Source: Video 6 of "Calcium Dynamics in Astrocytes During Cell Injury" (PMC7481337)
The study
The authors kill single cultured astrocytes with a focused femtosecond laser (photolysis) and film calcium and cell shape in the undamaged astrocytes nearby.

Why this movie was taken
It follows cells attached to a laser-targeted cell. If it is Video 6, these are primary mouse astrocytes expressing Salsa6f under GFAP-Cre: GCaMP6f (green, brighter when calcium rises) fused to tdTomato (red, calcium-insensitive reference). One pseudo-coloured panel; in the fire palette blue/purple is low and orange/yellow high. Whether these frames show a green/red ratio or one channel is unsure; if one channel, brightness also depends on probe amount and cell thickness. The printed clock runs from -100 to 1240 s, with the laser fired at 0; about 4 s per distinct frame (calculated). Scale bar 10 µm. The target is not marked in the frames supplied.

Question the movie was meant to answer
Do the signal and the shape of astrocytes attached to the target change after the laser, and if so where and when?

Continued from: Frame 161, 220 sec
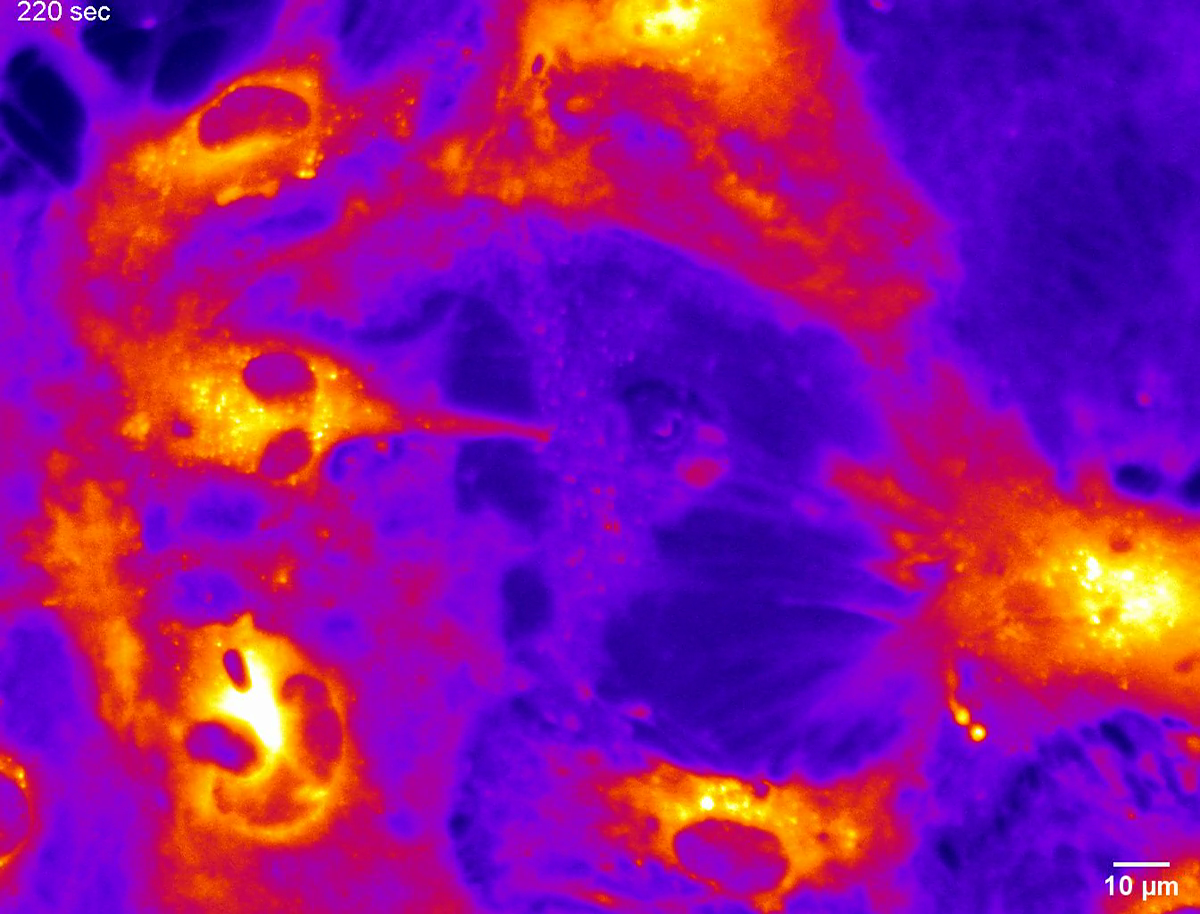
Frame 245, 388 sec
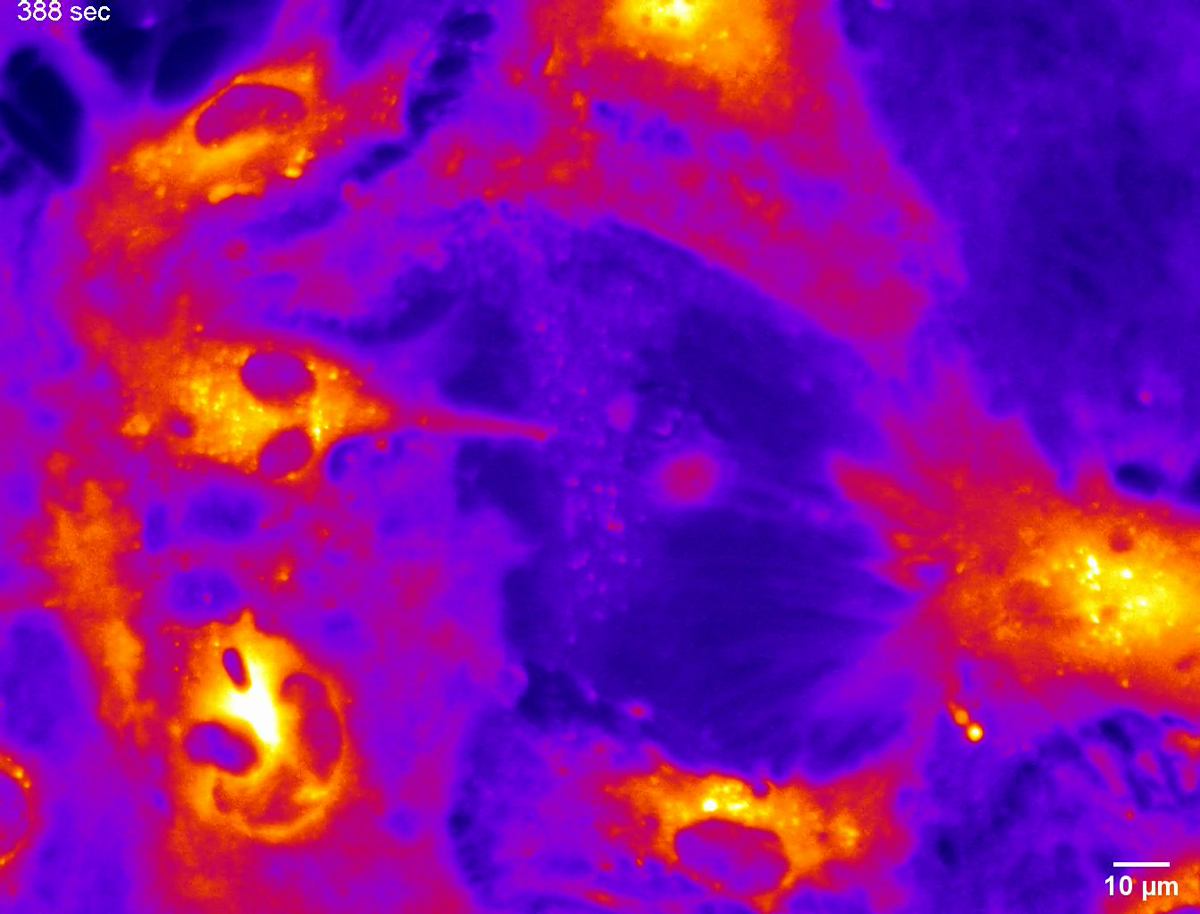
The astrocytes now change shape while calcium activity is limited to brief local flashes, mostly at the end of the upper-left astrocyte; no general surge returns. The right-hand neighbour gradually broadens its prongs facing the dead cell into a pointed fan, but the longest tip hardly advances. This supports local protrusion or thickening, probably actin-driven, more than migration into the vacated space.

The sheet below the upper astrocyte instead loses signal, by about a quarter, while its edge toward the dead cell stays put. A seam of dark spots, present since before the shot, separates it from the bright cell body, so it may be that cell's thin margin or a separate cell. Fading in place fits thinning or slow probe loss. A cleft opens on its far side by about 360 s, against the upper-left cell; another widens from about 300 s between the lower cell and the left-hand sheet. Such delayed gaps fit contractile pull parting weak contacts once load has shifted, though loss of thin cytoplasm could look similar.

In the dead cell, the lower column fades further. The larger bright body swells into a hazy sphere and a smaller one appears nearby, as expected of membrane-bound blebs taking up water and rising out of focus.

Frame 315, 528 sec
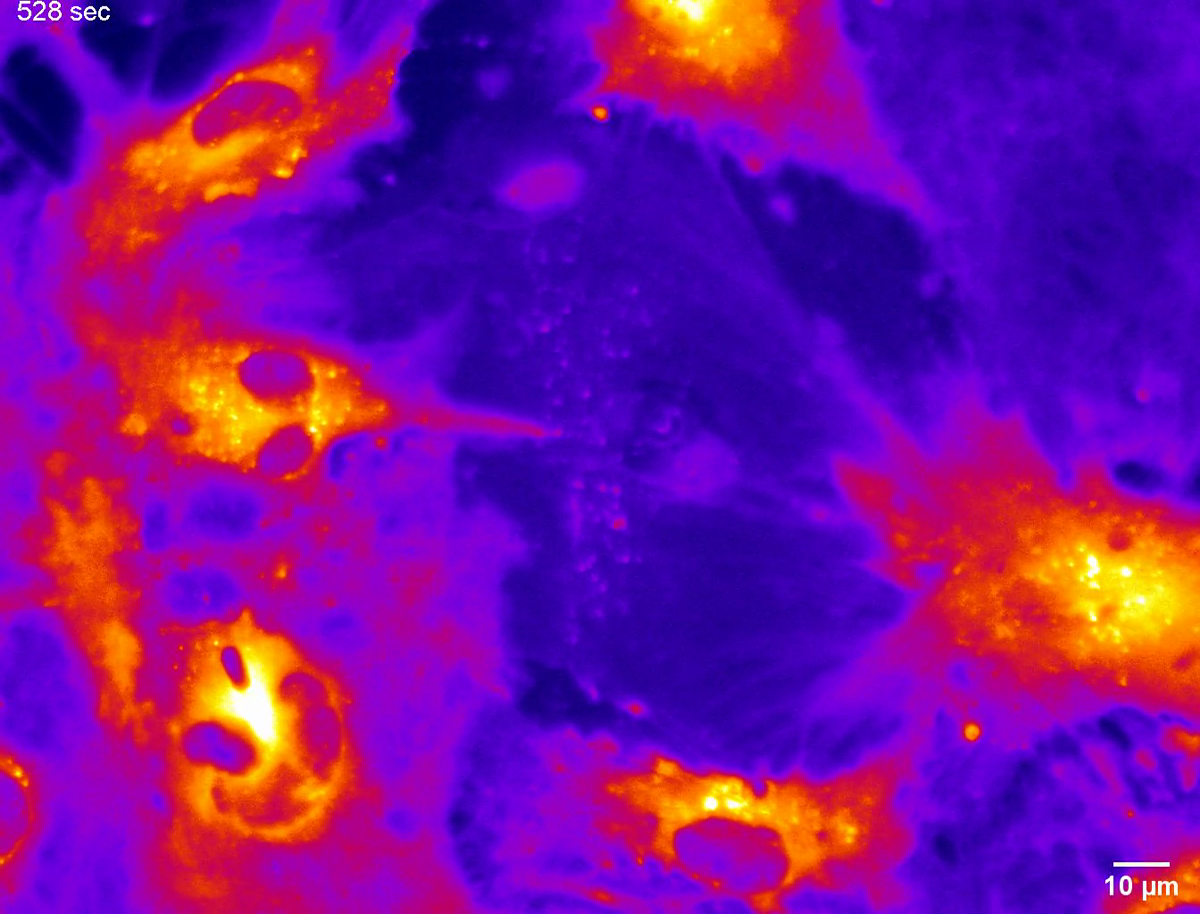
The sheet below the upper astrocyte now empties in place, the largest change among the neighbours. It fades across its whole width of about 20 µm, fastest from about 420 to 500 s, while its outer edge keeps its position until it is lost and the seam beside the bright cell body hardly moves. A contractile withdrawal would sweep the edge inward and should crowd cytoplasm into the body, but the body gains no signal. Loss of soluble probe through leaky membrane is therefore more likely, as in the laser-hit cell, perhaps because a thin margin tore or a second cell is dying. Thinning or lifting out of focus remains possible.

The sheet's last cytoplasm rounds up. Beads gather from about 436 s, and one swells into an isolated oval by 484 s and then fades, much like the dead cell's blebs. The cleft against the upper-left cell enlarges greatly. The emptying also exposes a straight edge and faint streaks that continue into the area of the dead cell.

The right-hand fan and left-hand process barely move, so the response is selective. The end of the upper-left astrocyte flashes briefly at 504, 520 and 532 s, too locally to explain the sheet's collapse. The dead cell's blebs fade further.

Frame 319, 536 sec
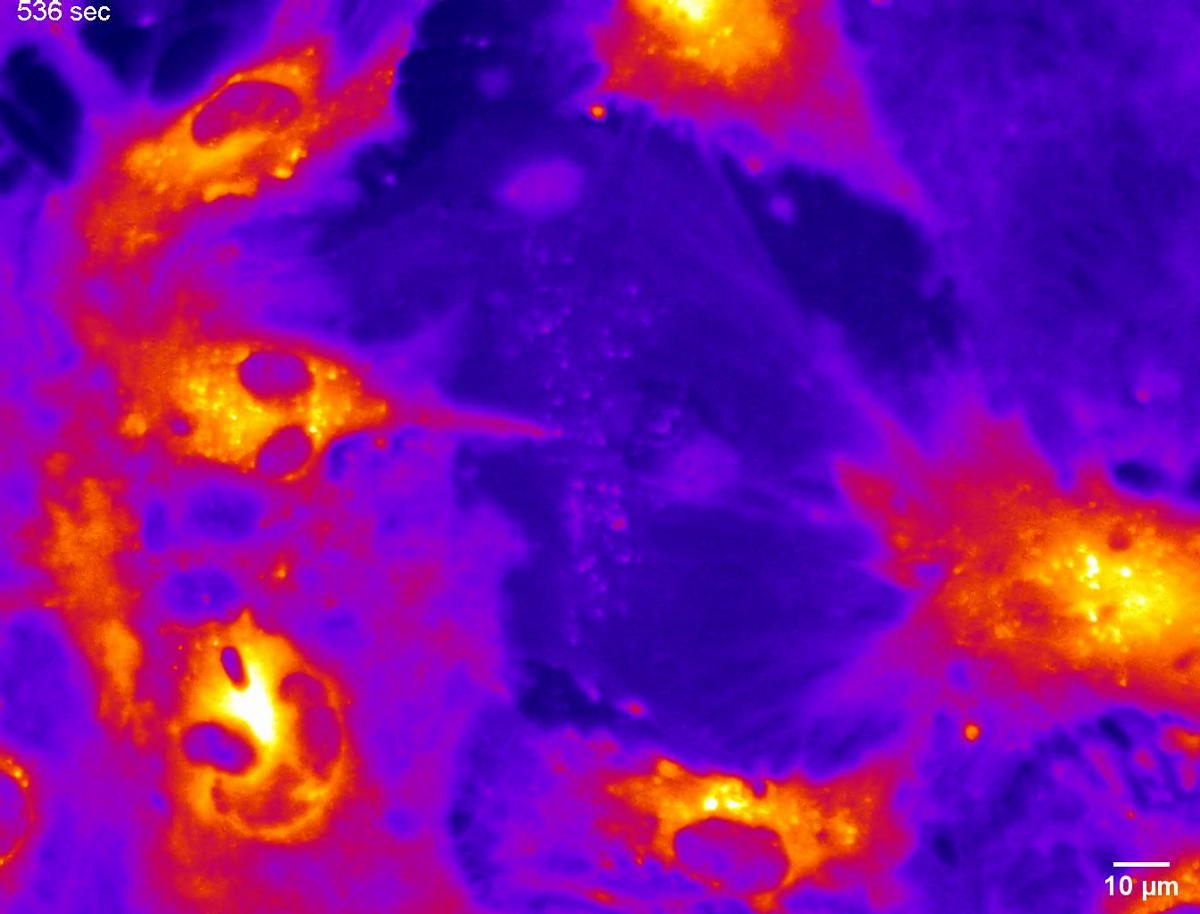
The upper sheet has almost finished emptying: over these 8 s its remaining haze fades slightly, while the border of the upper astrocyte's bright body and the cleft against the upper-left cell move by well under 1 µm. The border that remains is probably the edge of an intact cell still anchored to the substrate. So short an interval cannot show that it is stable.

The oval of cytoplasm left behind keeps fading, by about a tenth, while holding its position and roughly its size. Nearby intact cells hardly dim, so slow probe leakage is more likely than bleaching, though rising out of focus could contribute. In the dead cell, the puncta keep almost the same pattern. Free vesicles would jitter visibly in 8 s, so these are probably trapped in a residual cytoskeleton or stuck to a surface beneath.

A brief flash at the end of the upper-left astrocyte at 532 s is already over by 536 s, so some neighbours still make short, local calcium signals. The right-hand fan and left-hand process hold their shape.

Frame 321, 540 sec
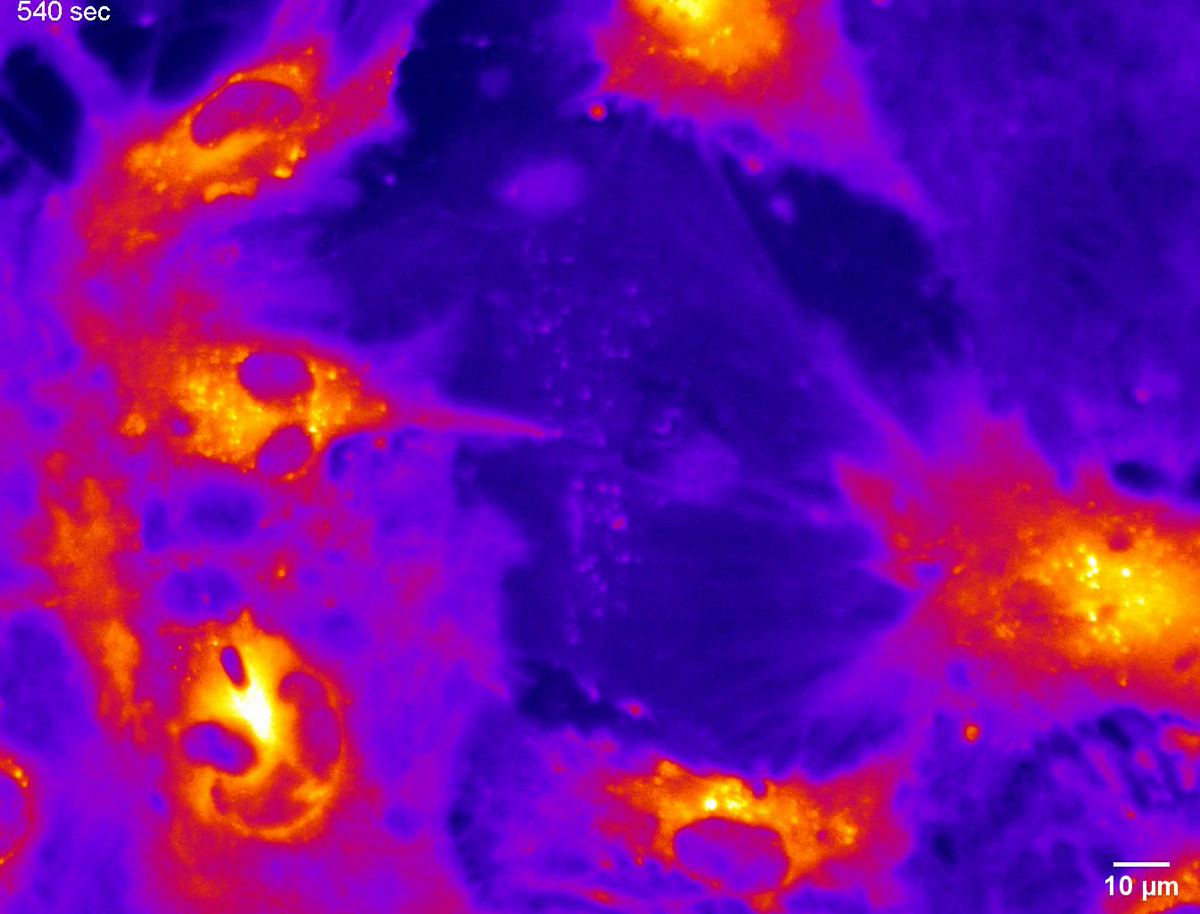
The astrocytes do not visibly change shape over these 4 s. The upper astrocyte's border, the cleft beside it, the right-hand fan, the left-hand process and the dead cell's puncta all keep their positions, as expected for cells whose adhesions are holding.

Every cell and the dim areas between them become about 7% dimmer in a single frame. A calcium change would start in particular cells and spare the bare areas, so this shared step is almost certainly illumination and not signalling. Nine minutes after the shot, the neighbours' shapes are still altered without any general calcium surge, which suggests that continuing adjustment does not need a large, sustained calcium signal. Brief local flashes, like those at the end of the upper-left astrocyte, continue to be possible between and within frames.

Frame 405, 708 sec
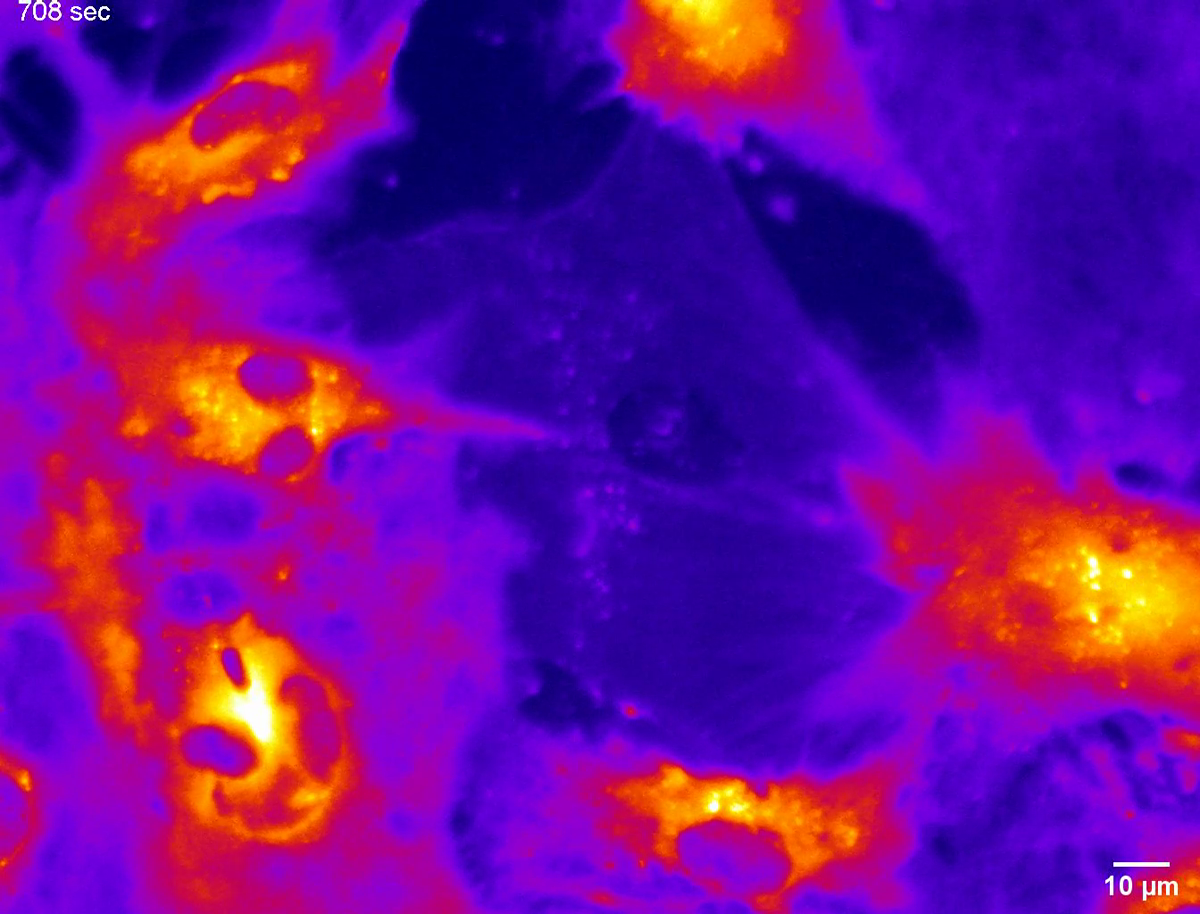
The emptied area clears and the upper astrocyte's remaining border relaxes. The border draws back only about 2-3 µm and becomes scalloped, with short spikes between the notches, probably where adhesions resist actomyosin pull. The leftover oval fades away by about 624 s, and the areas the upper sheet once covered turn as dark as bare substrate.

This exposes a broad, dim sheet with a fine, inward-curving upper edge and a straight right edge, tapering to the upper astrocyte. It runs without a break through the former column into the dim, streaked areas beside it, and stays about as bright as those areas were before the shot. It is therefore probably a flat, weakly expressing astrocyte lying beneath the dead cell, although the drained remnant must still contribute, since its puncta lie there. The left part of its upper edge slides inward by 2-3 µm.

The haze beside the damaged nucleus fades, probably through bleb leakage or detachment. It leaves a dark oval holding a curled bright fragment, either the emptied nuclear region or the nucleus of the cell beneath. The right-hand fan tips draw back slightly and the left-hand process holds. Brief local flashes continue, including one in the left-hand sheet at 600 s, but no calcium surge spreads.

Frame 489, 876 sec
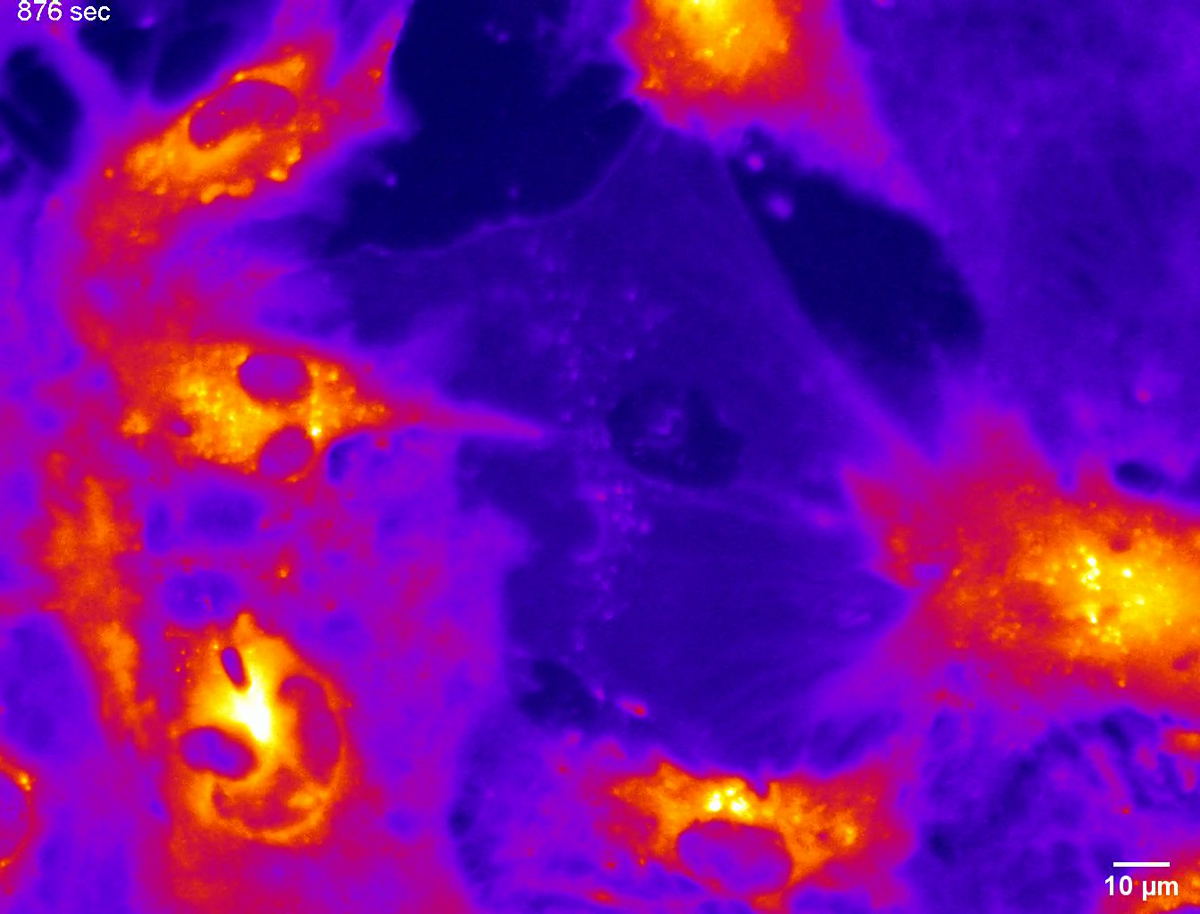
The dim sheet now behaves like a living cell with an active edge. The middle of its upper margin brightens into a line from about 775 s, which sweeps back toward the sheet's interior by about 2-3 µm over the next 100 s and then fades. In other cells, a margin that lifts, folds backward and fades is a membrane ruffle, made by actin polymerising under a poorly attached edge (PMC11507850). A passive free margin folding as an attachment releases could look similar once, so a drained remnant is not excluded. The left part of the margin slides inward by 3-4 µm over the interval, and its apex stays against the upper astrocyte.

The upper astrocyte's border creeps back only a few micrometres, mostly at its left corner, where spikes seen at 708 s shorten. These are probably retraction fibres whose adhesions are letting go under continued actomyosin pull; the rest of the border moves by less than 1 µm.

The right-hand fan and left-hand process barely move, so any redistributed load is probably near balance there. Brief local flashes continue near the upper-left astrocyte, but no neighbour shows a sustained calcium surge.

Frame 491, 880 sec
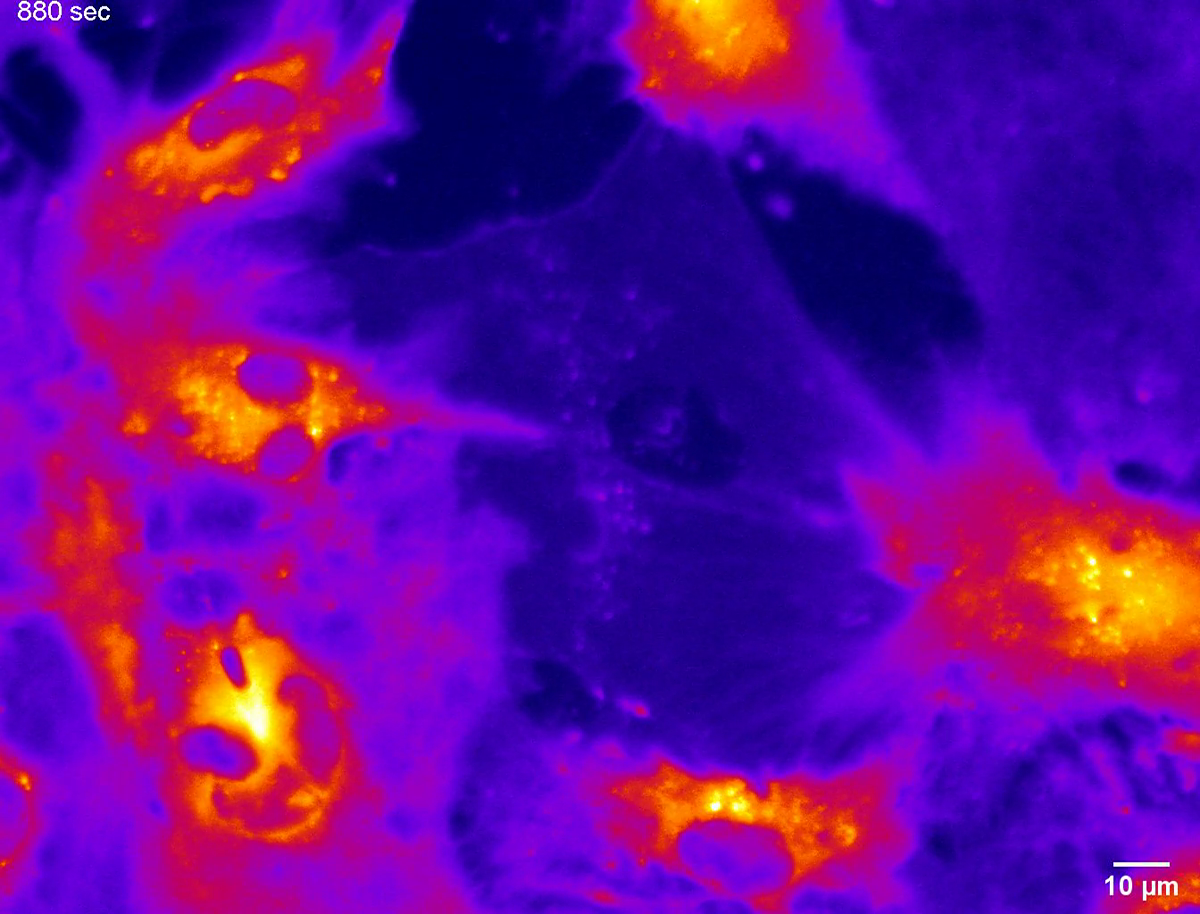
The astrocytes do not visibly change shape over these 4 s. The upper astrocyte's scalloped border, the dim sheet's curved margin, the right-hand fan and the left-hand process all keep their positions. At the recent margin speed of 2-3 µm in about 100 s, an edge would move only about 0.1 µm in this time, too little to see, so slow movement may well be continuing.

The lobed-nucleus cell dims in its thick centre, but every other cell and the dim areas dim with it, by about 10% in a single frame. A shared step like this fits illumination better than calcium clearance, which would differ between cells and spare the bare areas. The dead cell's puncta also stay in place, as expected if they are held in an anchored remnant or in the sheet beneath. No neighbour starts a clear calcium rise here, though a small or local one could be missed.

